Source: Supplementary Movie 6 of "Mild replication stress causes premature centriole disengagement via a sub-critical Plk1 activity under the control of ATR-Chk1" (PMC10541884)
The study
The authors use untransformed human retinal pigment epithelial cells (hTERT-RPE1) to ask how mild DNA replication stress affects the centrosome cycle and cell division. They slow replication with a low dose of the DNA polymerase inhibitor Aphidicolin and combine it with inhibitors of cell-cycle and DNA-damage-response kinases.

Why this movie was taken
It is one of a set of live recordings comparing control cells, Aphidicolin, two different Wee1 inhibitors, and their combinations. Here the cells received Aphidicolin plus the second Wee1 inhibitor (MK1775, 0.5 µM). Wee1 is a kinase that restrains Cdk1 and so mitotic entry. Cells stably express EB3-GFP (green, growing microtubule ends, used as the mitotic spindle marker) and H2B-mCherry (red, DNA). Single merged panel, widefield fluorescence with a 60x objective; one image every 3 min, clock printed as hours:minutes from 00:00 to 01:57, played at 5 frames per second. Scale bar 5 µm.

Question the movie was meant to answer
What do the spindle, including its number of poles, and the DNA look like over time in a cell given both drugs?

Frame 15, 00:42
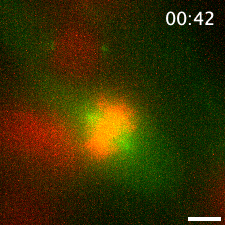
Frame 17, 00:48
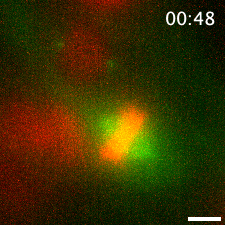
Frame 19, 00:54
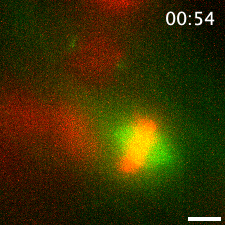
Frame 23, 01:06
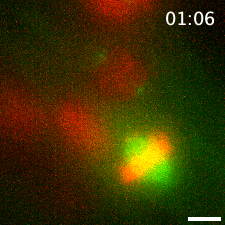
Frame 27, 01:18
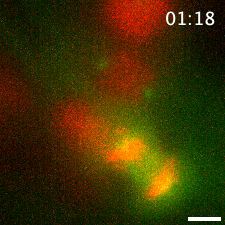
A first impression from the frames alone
Small H2B body stays near one pole through late metaphase and into anaphase onset. Frames: a faint H2B patch lies about 3.5 to 4 µm off the plate from 01:00 to 01:12 and keeps to the spindle axis while the spindle turns. It appears after a compact plate had already formed at 00:48 to 00:54. Inference: a polar chromosome, an acentric fragment or a chromosome lost from the plate. An acentric fragment pushed poleward would not hold the checkpoint, whereas an unattached chromosome might explain the roughly 35 to 40 min from breakdown to anaphase. Anaphase beginning with the body still off the plate fits a fragment or a syntelic chromosome better than a persistently unattached one.

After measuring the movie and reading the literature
A stray chromosome-like body sits near one pole
In one cell given Aphidicolin and a Wee1 inhibitor, a small DNA body, with a signal compatible with a single chromosome or a large fragment, is seen near one spindle pole for about ten minutes shortly before the chromosomes separate.

What cannot be tested comes first: the movie has no centromere marker, checkpoint marker or depth, and only one cell with both drugs has a readable metaphase plate. So the count is 1 of 1, and cause and mechanism stay open.

The first reader's DNA body near one pole is there. From 01:00 to 01:09 a compact H2B signal sits 3.5-4.2 µm from the plate centre, close to the spindle axis. Its contrast is 19-24 units, against 5-7 on the same side in the four frames before and 5-10 on the other side. EB3 has no matching spot, and plate sharpness does not jump. At 01:12 it is marginal: contrast 15, but no better than background by the stricter ratio.

The best mass estimate is 1.2-1.8% of the pre-mitotic nucleus, against 2.2% for an average chromosome. Two frames give 0.5-1%, and a cruder method gave almost nothing except in one frame. A whole small or medium chromosome fits best, and a large fragment nearly as well. The first reader's preference for a fragment or syntelic chromosome is not decided here.

A neighbour's micronucleus is unlikely because the matching place is empty at 00:57. Still, the neighbour drifts the same way, and the body is almost as steady relative to it as to the plate. A looped arm is possible, since a lump joins the plate in the first two frames.

Did it leave a finished plate? The plate looks clean from 00:48 to 00:57, but a synthetic body in those frames is hard to separate from background by the stricter ratio, and the plate turned about 12 degrees as the body appeared. It may have been hidden. Did anaphase start with it unaligned? Probably, because the plate thickens at 01:12 and splits by 01:15, but the body is weak then and its fate is lost. The link to mitotic duration is not supported: the Wee1i-2-only cell held its plate longer with no such body measured.

It is absent in 3 of 3 testable movies (DMSO, two Wee1 inhibitors, one cell each). The Aphidicolin and Aph+Wee1i-1 movies are untestable in metaphase, so drug dependence is unknown. The Aphidicolin cell shows a lagging piece in anaphase.

The source paper uses this cell for spindle poles only; Fig. 3A shows a small saturated DNA inset. Supplementary Fig. S2A was not available. The nearest paper, PMC6687892, reports lagging DNA and both kinds of micronuclei in this line. What is left as new is one body in one cell: real, modest, a known kind.

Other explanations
(1) Acentric or broken fragment, about 28%. For: Aphidicolin raises CENP-A-negative micronuclei to 1.6%, about as often as CENP-A-positive ones (1.7%), in RPE1; the lower mass estimates suit it. Against: the best mass estimates are near one chromosome. Not separable without CENP-A.
(2) A long arm or loop still joined to the plate, about 10%. For: a joined lump in frames 21-22 and arms in frames 16 and 25. Against: visible gap in frames 23-24.
(3) Micronucleus or debris of the neighbouring cell, about 10%. For: the neighbour drifts the same way, and in frames 21-24 the body keeps nearly as steady a position to the neighbour (x 39-46, y 10-14 px) as to the plate (axial 23-28, lateral -4 to +3 px), so co-movement does not decide. Against: nothing at the matching neighbour position in frame 20 (4.3 versus 19.5-24.8); in frame 25 it departs from the neighbour (y 21) but stays on the spindle axis, though that frame is marginal.
(4) EB3 bleed-through, noise or saturation, about 2%.
Delay: breakdown to anaphase is roughly 36-42 min here. The Wee1i-2-only cell held a plate from about 00:18 to 01:03, with no such body in the frames measured. The body is not needed to explain duration.

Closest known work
PMC6687892 (opened by passages), nearest: same group and RPE1 EB3-GFP/H2B-mCherry line with Aphidicolin; lagging DNA in 10.7% of anaphases at 400 nM, and CENP-A-positive and -negative micronuclei both rise. Same: whole chromosomes and acentric pieces missegregate after mild replication stress. Left as new: one off-plate body in metaphase with Wee1 also inhibited, in one cell.
PMC9066052 (opened by passages): misaligned polar chromosomes in RPE1 raise missegregation and delay mitosis (66 versus 27 min). Differs: made by CENP-E inhibition.
PMC5650293 (opened by passages): MK-1775 gives centromere fragmentation and metaphase arrest in HeLa; kinetochores cluster away from the DNA.
PMC10307639 (abstract only): acentric fragments of pulverised chromosomes tracked live through mitosis.

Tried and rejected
EB3 bleed-through: rejected. Focus change: no change in plate sharpness. Neighbour's micronucleus: unlikely but not excluded; empty at the matching place in frame 20, yet co-movement does not separate it. First mass estimate with a plane fit gave near zero or negative sums and was replaced by a plate-distance-aware fit; the disagreement is kept as an uncertainty. Robust z was distorted by plate edges entering the search zone in DMSO frame 11 and Wee1i-1 frame 19, so absolute contrast with synthetic bodies was added. Prometaphase frames 13-15 also give contrast 15-23 from ordinary uncongressed arms, so the measure finds any DNA protrusion, not only stray bodies. Fate in frames 26-28 could not be followed. A fixed-position test of frame 25 alone was not run.

